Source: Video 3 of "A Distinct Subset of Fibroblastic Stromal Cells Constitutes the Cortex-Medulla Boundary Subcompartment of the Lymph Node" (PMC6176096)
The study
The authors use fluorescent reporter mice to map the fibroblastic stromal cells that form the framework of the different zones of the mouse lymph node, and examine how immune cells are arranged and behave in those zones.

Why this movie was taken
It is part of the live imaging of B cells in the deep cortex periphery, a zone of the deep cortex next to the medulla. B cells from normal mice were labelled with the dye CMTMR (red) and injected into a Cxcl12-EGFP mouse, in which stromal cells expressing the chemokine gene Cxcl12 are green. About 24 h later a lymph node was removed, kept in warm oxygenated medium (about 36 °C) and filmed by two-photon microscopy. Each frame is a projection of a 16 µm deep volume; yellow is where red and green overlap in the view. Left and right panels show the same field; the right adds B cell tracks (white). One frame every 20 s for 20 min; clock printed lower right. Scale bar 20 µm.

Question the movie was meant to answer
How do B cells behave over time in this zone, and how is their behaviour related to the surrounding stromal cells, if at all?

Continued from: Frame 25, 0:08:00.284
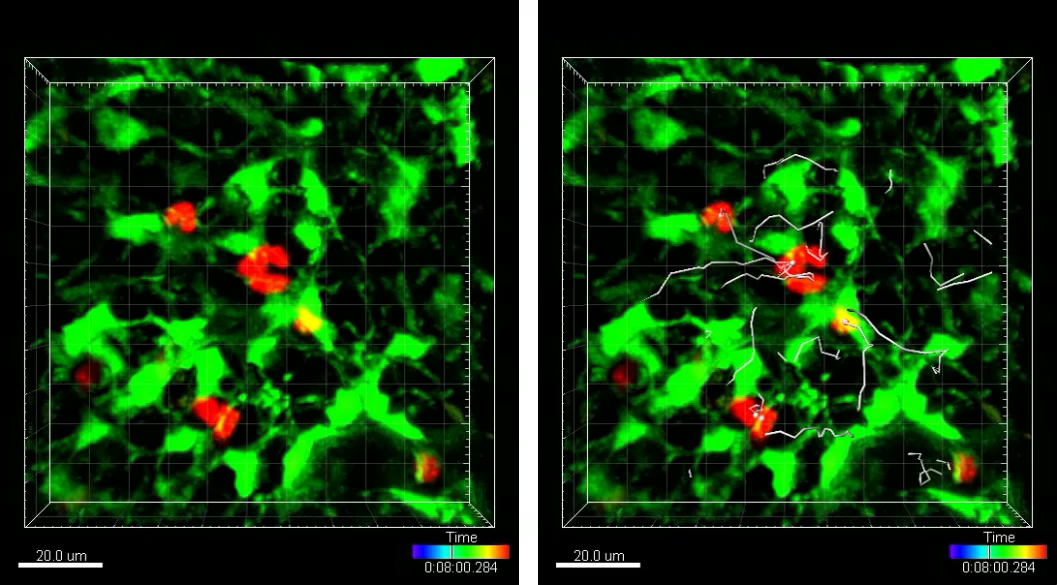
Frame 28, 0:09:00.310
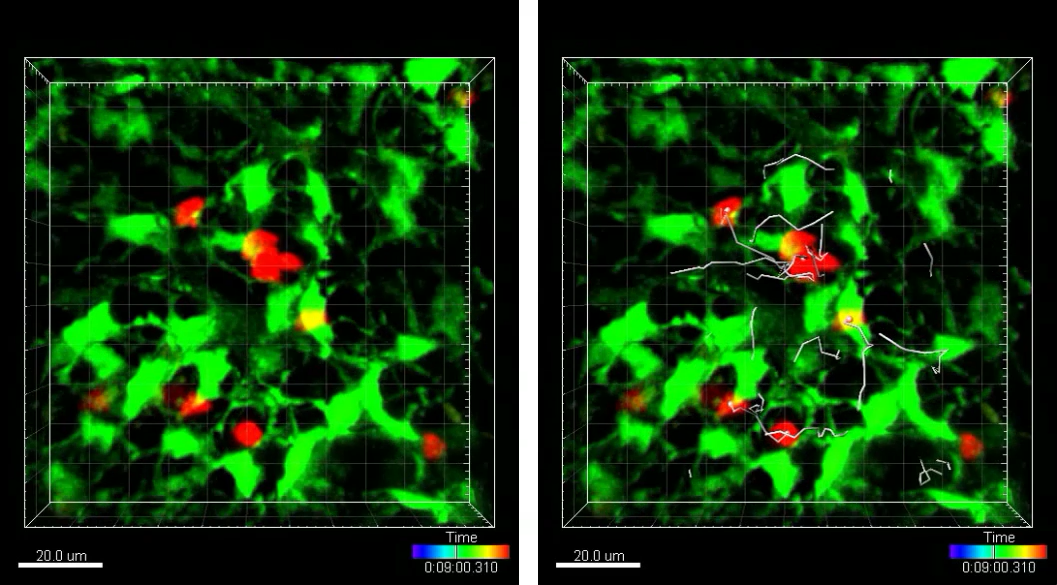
The B cells separate and re-sort among stromal niches rather than staying bound to one another. The lower pair parts within 20 s: one stays tucked under an arched stromal body with partial label overlap, while the other elongates, brushes the next stromal body and rounds up about 7 µm away, in a space ringed by fine reticular processes. It partly retraces the route by which one of the pair arrived, which argues against a steady one-way cue; their earlier merging hides which cell it is.

The converging group stretches into a chain reaching the central stromal body, then compacts by 1 min, with one member overlapping stroma. This looks like probing, though sliding at different depths could mimic it. The central B cell stays put, nearly fully overlapping stroma.

The formerly tailed cell keeps becoming two-lobed with little net travel, so it is probably remodelling in place rather than passing through a gap.

The far-left cell brightens, moves about 7 µm, then fades over stroma.

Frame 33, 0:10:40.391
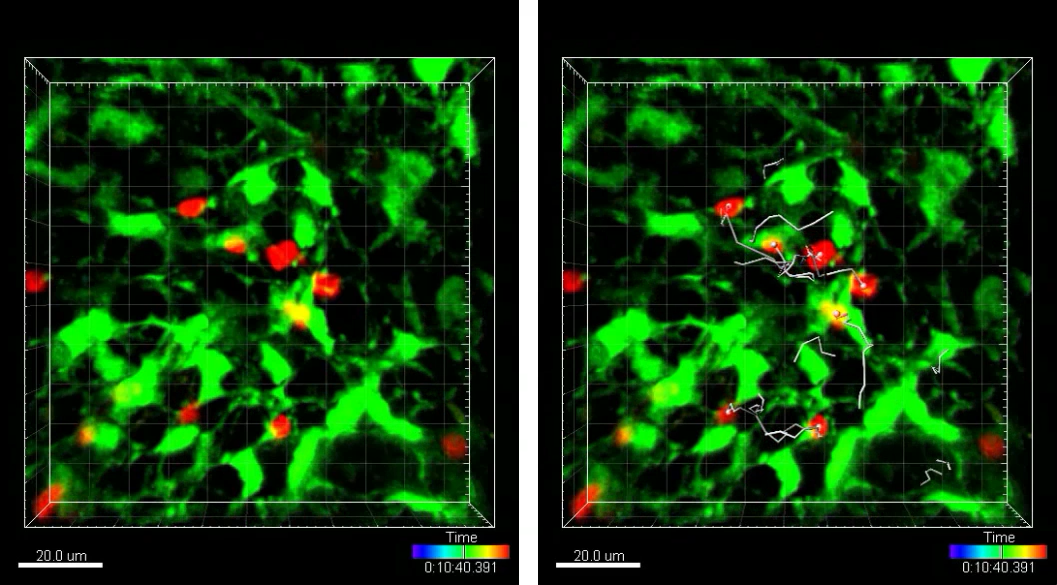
The crowded B cell group finally disperses, and its outer members take up separate stromal contacts, so it was a transient traffic knot rather than a stable cluster. It first opens into four lobes within 40 s. One B cell then leaves to the left and gains partial overlap with a stromal body, while another travels about 9 µm the other way, past fine processes, to the flank of the central stroma. The middle body, possibly two cells, stretches and then compacts in place. Leaving in opposite directions argues against one shared directional cue.

The central B cell keeps its overlap for about a minute, then stretches and shifts about 4 µm across the stroma, so its long pause was not fixed anchorage. The lower B cell pauses in its ringed space for about 20 s, then carries on about 8 µm the same way, toward the lower strand, and rounds up against a stromal process with partial overlap. Its former partner barely moves. The formerly tailed cell also stays put.

New B cells appear at the left edges. A stromal body also emerges near the centre, so a slight tissue shift in depth may affect some overlaps.

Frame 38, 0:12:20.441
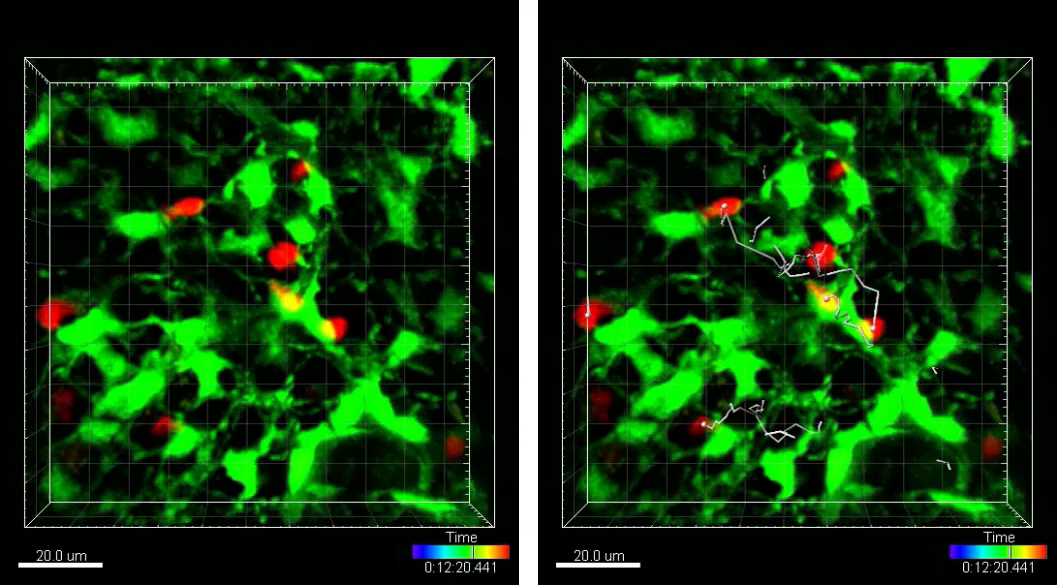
The B cells keep making and breaking contacts with the reticular scaffold, and one now skirts it before touching down again. The outer member of the old group loses label overlap within 20 s, crawls about 10 µm through the space beside the central stroma, then overlaps its lower tip. It probably reached the tip without continuous adhesion to bright stroma, though fine processes could have supported it. The central B cell stays overlapping the same stroma but stretches and shifts about 4 µm.

At the upper arch, a faint B cell brightens as it crosses the stroma and enters the enclosed space, so that space is accessible. Another slides off a lower-left stromal body, travels about 14 µm and fades, while its neighbour skims a stromal body for about 6 µm.

The middle body resolves into two B cells that part, line up and end as one outline, so the knot is not entirely dispersed. The lower B cell and the group's left-hand member vanish, probably in depth, so their stromal contacts cannot be followed.

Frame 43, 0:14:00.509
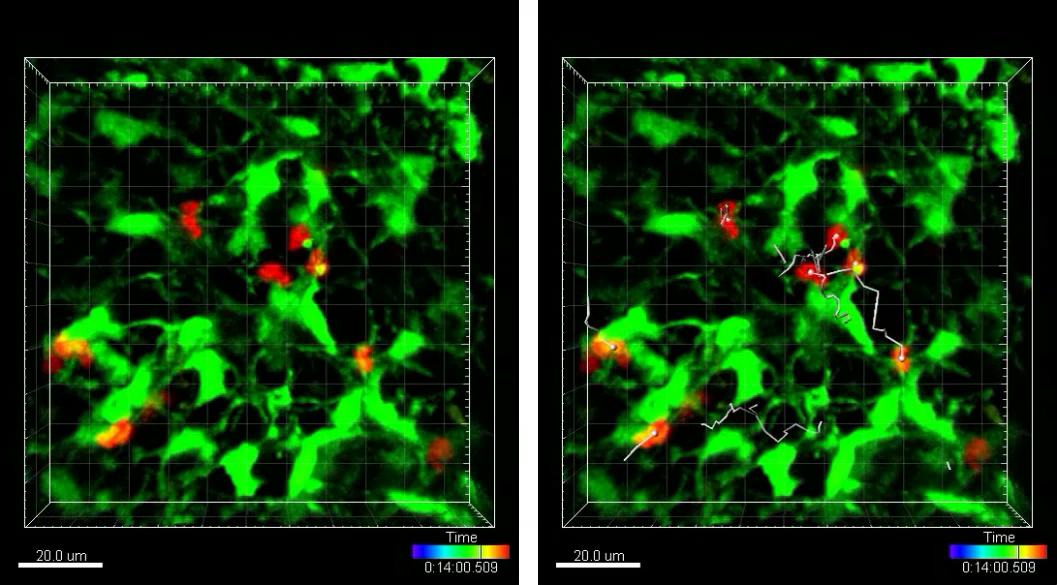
The B cells move onto and off reticular cells at once, and one reuses an earlier crossing. The B cell at the lower tip of the central stroma loses label overlap within 20 s, then crawls about 10 µm to the fine processes joining the branched stromal body, regaining overlap. An earlier cell crossed here too, so this probably is a shared bridge. The long-staying central B cell ends its stay: it slides about 6 µm off the upper end of the stroma, its overlap falling from about 90% to almost nothing, and comes to rest beside the last members of the old group.

At the lower left, two B cells each move about 9 µm onto separate stromal bodies and stretch over them, probably actin-driven spreading. The central pair parts again around a stromal body, though that outline shrinks meanwhile, so tissue movement in depth could alter those overlaps.

The upper-left B cell, the formerly tailed member that left the group and has held its place for minutes, turns and elongates.

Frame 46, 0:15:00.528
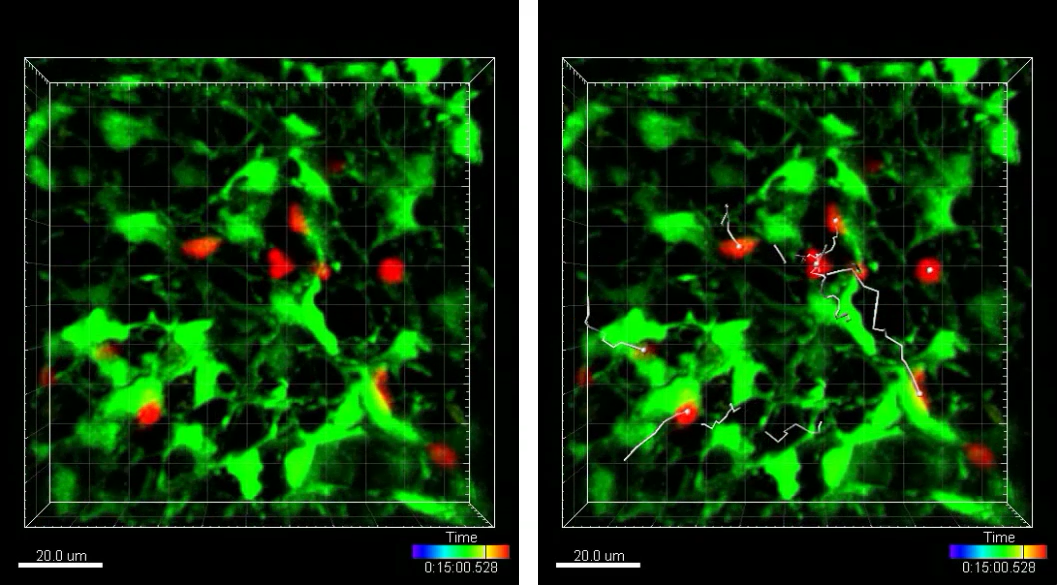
The B cells carry on relaying along the reticular scaffold, and the crossing reported last time now ends in a firm landing. The bridge B cell waits about 20 s while overlap grows at its leading end, then moves about 9 µm onto the branched stromal body and flattens into a thin strip along its limb. Stretching along the stromal edge fits crawling on it as a track, probably through actin-driven spreading and integrin grip, and an earlier cell paused at this branch too.

At the lower left, one B cell skirts its stromal body for about 9 µm, loses most overlap and rounds up; the other advances about 7 µm and fades. The upper-left cell rounds, then stretches in a new direction, about 7 µm on.

Of the three central B cells, one member of the pair moves up along a fine process, while the other shrinks and dims beside that process. The cell that had long stayed on the central stroma reshapes in place, now without overlap. A new B cell brightens and rounds up in a space without bright EGFP, probably arriving from another depth. The upper arch also changes outline, so some tissue shift is likely.

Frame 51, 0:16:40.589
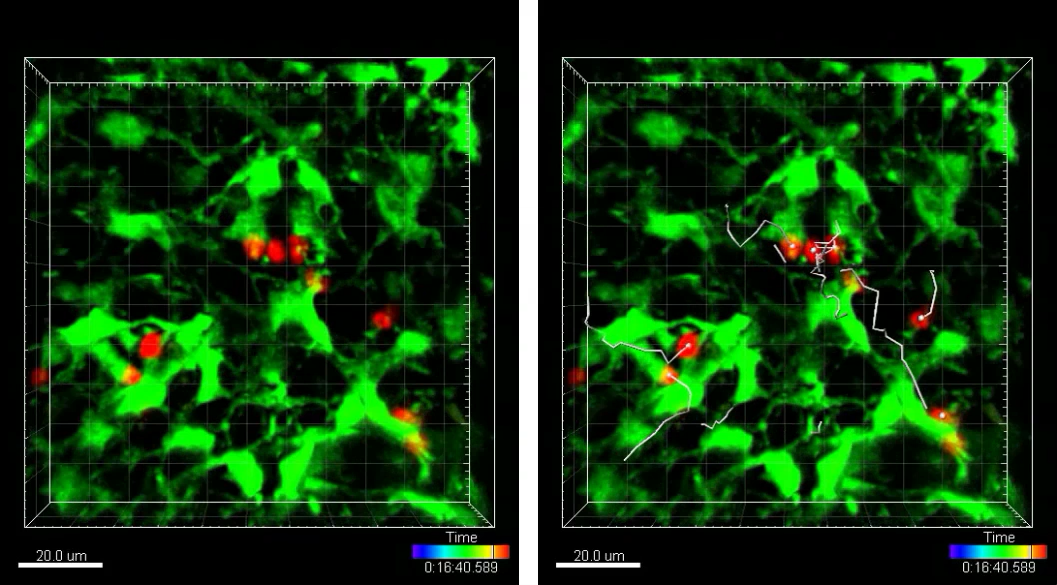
The B cells use reticular cells as meeting points, converging on them and then turning apart or lining up. At the lower left, one B cell climbs onto its stromal body, overlapping almost completely by 40–60 s, while the other, which had faded but evidently not left, brightens and approaches. They touch or superimpose, then turn in different directions as the climber loses most overlap, so the meeting was probably jostling rather than stable adhesion.

The upper-left B cell stretches to a stromal body, rounds up on it, then slides down its flank, about 18 µm in all, returning to the site it left about 10 min ago. There the former long-stayer and the cell that had moved up merge in outline and re-separate, leaving three cells side by side; the knot can therefore re-form, perhaps because these routes intersect.

On the branched limb, the landed B cell slides onward, fades and probably re-emerges about 7 µm away beside another B cell gaining overlap. The dim B cell beside the fine process brightens and gains overlap at the upper tip of the central stroma. Crawling still does not require bright EGFP: the right-hand B cell covers about 12 µm through a dark space.

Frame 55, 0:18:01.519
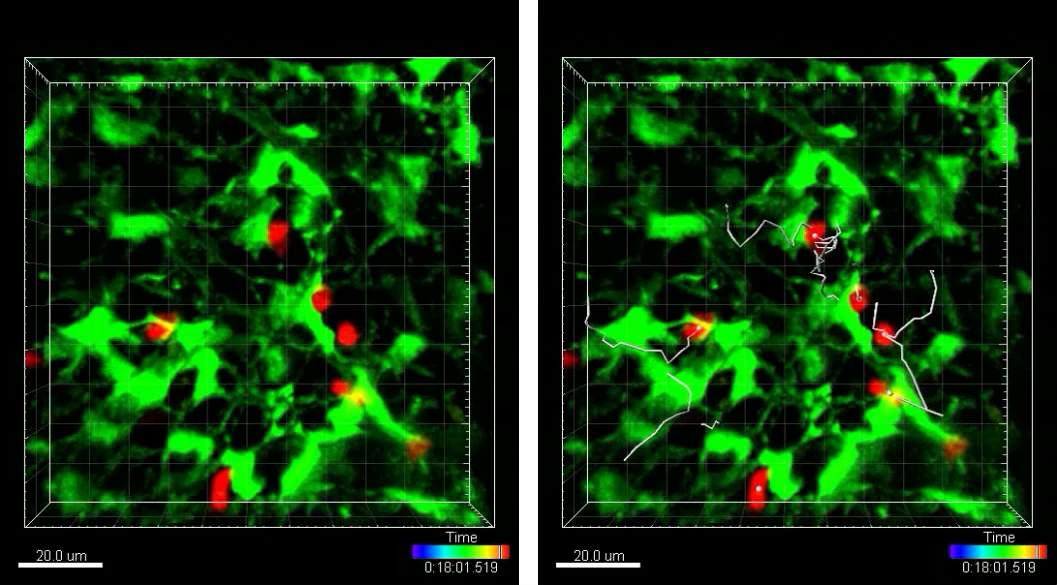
The B cells turn back onto stroma they have already used, so the reticular scaffold works as a two-way track. On the branched limb, one B cell climbs about 13 µm. Its overlap starts at the leading side, covers it almost entirely by 60 s, then leaves a small part emerging beyond the junction. This fits a cell straddling the stroma as it crosses, and its track suggests it is the earlier lander reversing. Its neighbour stays put.

The right-hand B cell nearly fades, returns elongated, then rounds beside the central stromal tip, about 9 µm on, probably after a brief excursion in depth. The B cell that had brightened at the upper end of the central stroma slides about 4 µm down its flank and fills out, so this body has a new occupant.

The upper trio becomes one tailed outline, so exit and superposition cannot be distinguished. At the lower left, one B cell settles under a stromal strand as its partner fades. A newly arriving cell elongates along the lowest stromal body, again suggesting contact-guided crawling.

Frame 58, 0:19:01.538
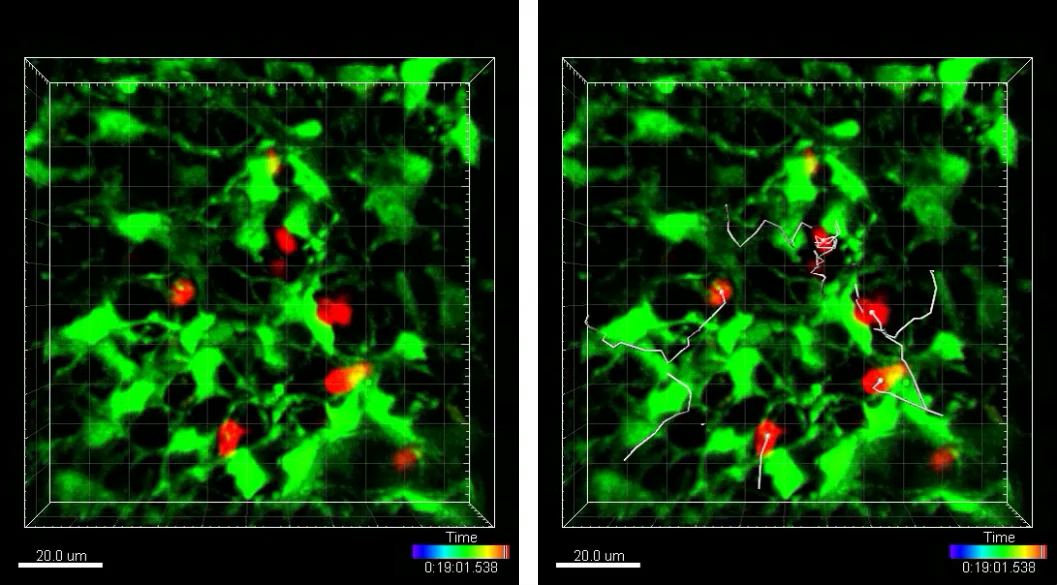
The B cells keep threading through the reticular mesh, and the lowest one gives a clear passage between stromal cells. It reaches forward in 20 s, narrowing where its label overlaps a stromal edge, then passes between two reticular cells and compacts in the mesh beyond, about 12 µm from its start. Actin-driven squeezing probably carries it, with the stroma offering traction or simply confining the route.

Contact remains optional: the lower-left cell drops its overlap within 40 s and rounds up about 10 µm away, where overlap is only patchy. On the branched limb, the straddling cell emerges rounded at the junction; an overlapping lobe then appears beside it, either a new extension or a second cell.

The right-hand B cell climbs to the new occupant of the central stroma until their outlines merge against that body, another meeting at a reused foothold. The upper tailed outline splits into one bright and one faint body, so it probably held at least two cells. A newcomer appears on the arch, whose changing outline suggests some tissue shift.

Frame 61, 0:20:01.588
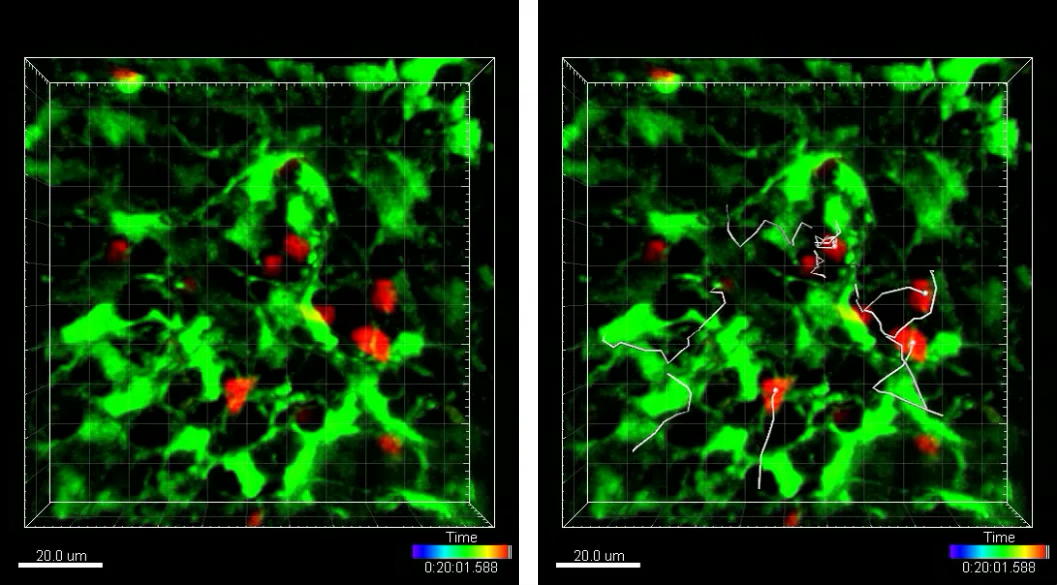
The B cells end the movie as they began, trading one reticular foothold for another. The pair that met at the central stroma parts within 20 s: one, probably the visitor, elongates and travels about 11 µm into the dark space, partly retracing its approach, while the other remains and regains stromal overlap. This meeting, too, was transient.

On the branched limb, the two-lobed outline gathers stromal overlap, then leaves the junction and compacts about 11 µm away near the next stromal body. The lobes travelling together favour one cell, although they reappear at the end, so two remain possible. The lowest B cell continues about 10 µm through the mesh to another stromal body.

The left-hand cell waits, then almost vanishes within 20 s as another brightens nearby, probably traffic in depth, though the arch outline shifts again.

Over 20 min, B cells repeatedly use this Cxcl12-expressing scaffold as temporary, two-way footing but also cross spaces without bright EGFP. Whether CXCL12 itself guides them remains untested here.

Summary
Cxcl12-expressing reticular cells form a largely stationary, branched scaffold through which B cells crawl, probably amid many unlabelled lymphocytes. The B cells move in a stop-and-go way, stretching and rounding, at about 6 µm/min on average, with bursts of roughly 10 µm in 40 s between pauses. By 2:40–4:00 one has travelled down the central stroma and over fine processes to the next stromal body. From 4:00–4:40 several converge in a space with little bright EGFP; their knot is tight at 7:00 and largely disperses by 10:40, its members leaving in different directions. Meanwhile another B cell climbs the central stroma, opposite to the earlier traveller, stays there until about 12:40, then moves off to the old knot site. At 14:00–15:00 a B cell crosses the same bridge and spreads along the branched limb, and a cell probably the same one turns back by 18:01. At 20:01 B cells are still exchanging footholds. The labelled B cell area in view falls by about half over the first 10 min and then levels off, probably through movement out of depth, with small tissue shifts and some dimming contributing.

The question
The movie answers partly. B cells remain motile for 20 min, alternating bursts, pauses and reversals; their mean projected speed of 6.4 µm/min is near that of B cells elsewhere in node parenchyma (about 5 µm/min, PMC9715433). They often crawl along, pause on and pass between Cxcl12-expressing cells, as in the stroma-to-stroma journey (2:40–4:00), the reused bridge (14:00–15:00) and the passage between reticular cells (19:01). Contact is temporary and not required: they also cross spaces without bright EGFP (0:40, 16:40, 20:01), though dim or unlabelled stroma could support them. Across the movie, overlap with bright stroma is no greater than for the same outlines placed at random (25% against 26% of cell area), and edge contact is only slightly commoner (88% against 81%). Nor are B cells detectably slower on stroma than off it (about 6.5 and 6.1 µm/min). The mesh is so dense that contact is nearly unavoidable, so most of it needs no attraction. Flattened depth hides true touch, and without CXCL12 or CXCR4 blockade, active guidance is unproven.

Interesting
First, B cells use the route between the central stroma and branched body in both directions (2:40–4:00, 5:20–7:00, 14:00–20:01). It could be a preferred track or simply the open gap. Reuse is fairly certain, preference is not. Around high endothelial venules, T and B cells do share crossing sites through reticular cells (PMC9715433). Compare three-dimensional tracks with simulated walks through the same mesh, and repeat with CXCR4 or integrin blockade.

Second, a B cell knot forms, disperses and partly re-forms nearby (4:00–10:40, 16:40), and one member that left at about 7:00 comes back. It might reflect a local cue, an unlabelled partner such as a dendritic cell, or intersecting paths. Convergence is clear, but its cause is a guess. Label dendritic cells and all lymphocytes, and test whether knots recur at fixed sites.

Third, one B cell lingers on the central stroma from about 7:00 to 12:40, overlapping it by about 90% for much of that time, then leaves; a different B cell occupies the same body from about 16:40 to the end. The first cell could differ in adhesion or chemokine receptor level, be briefly trapped, or sit at a favourable site. Its identity is fairly secure, the reason is not. Photoconvert lingering cells, then measure CXCR4 and integrins.

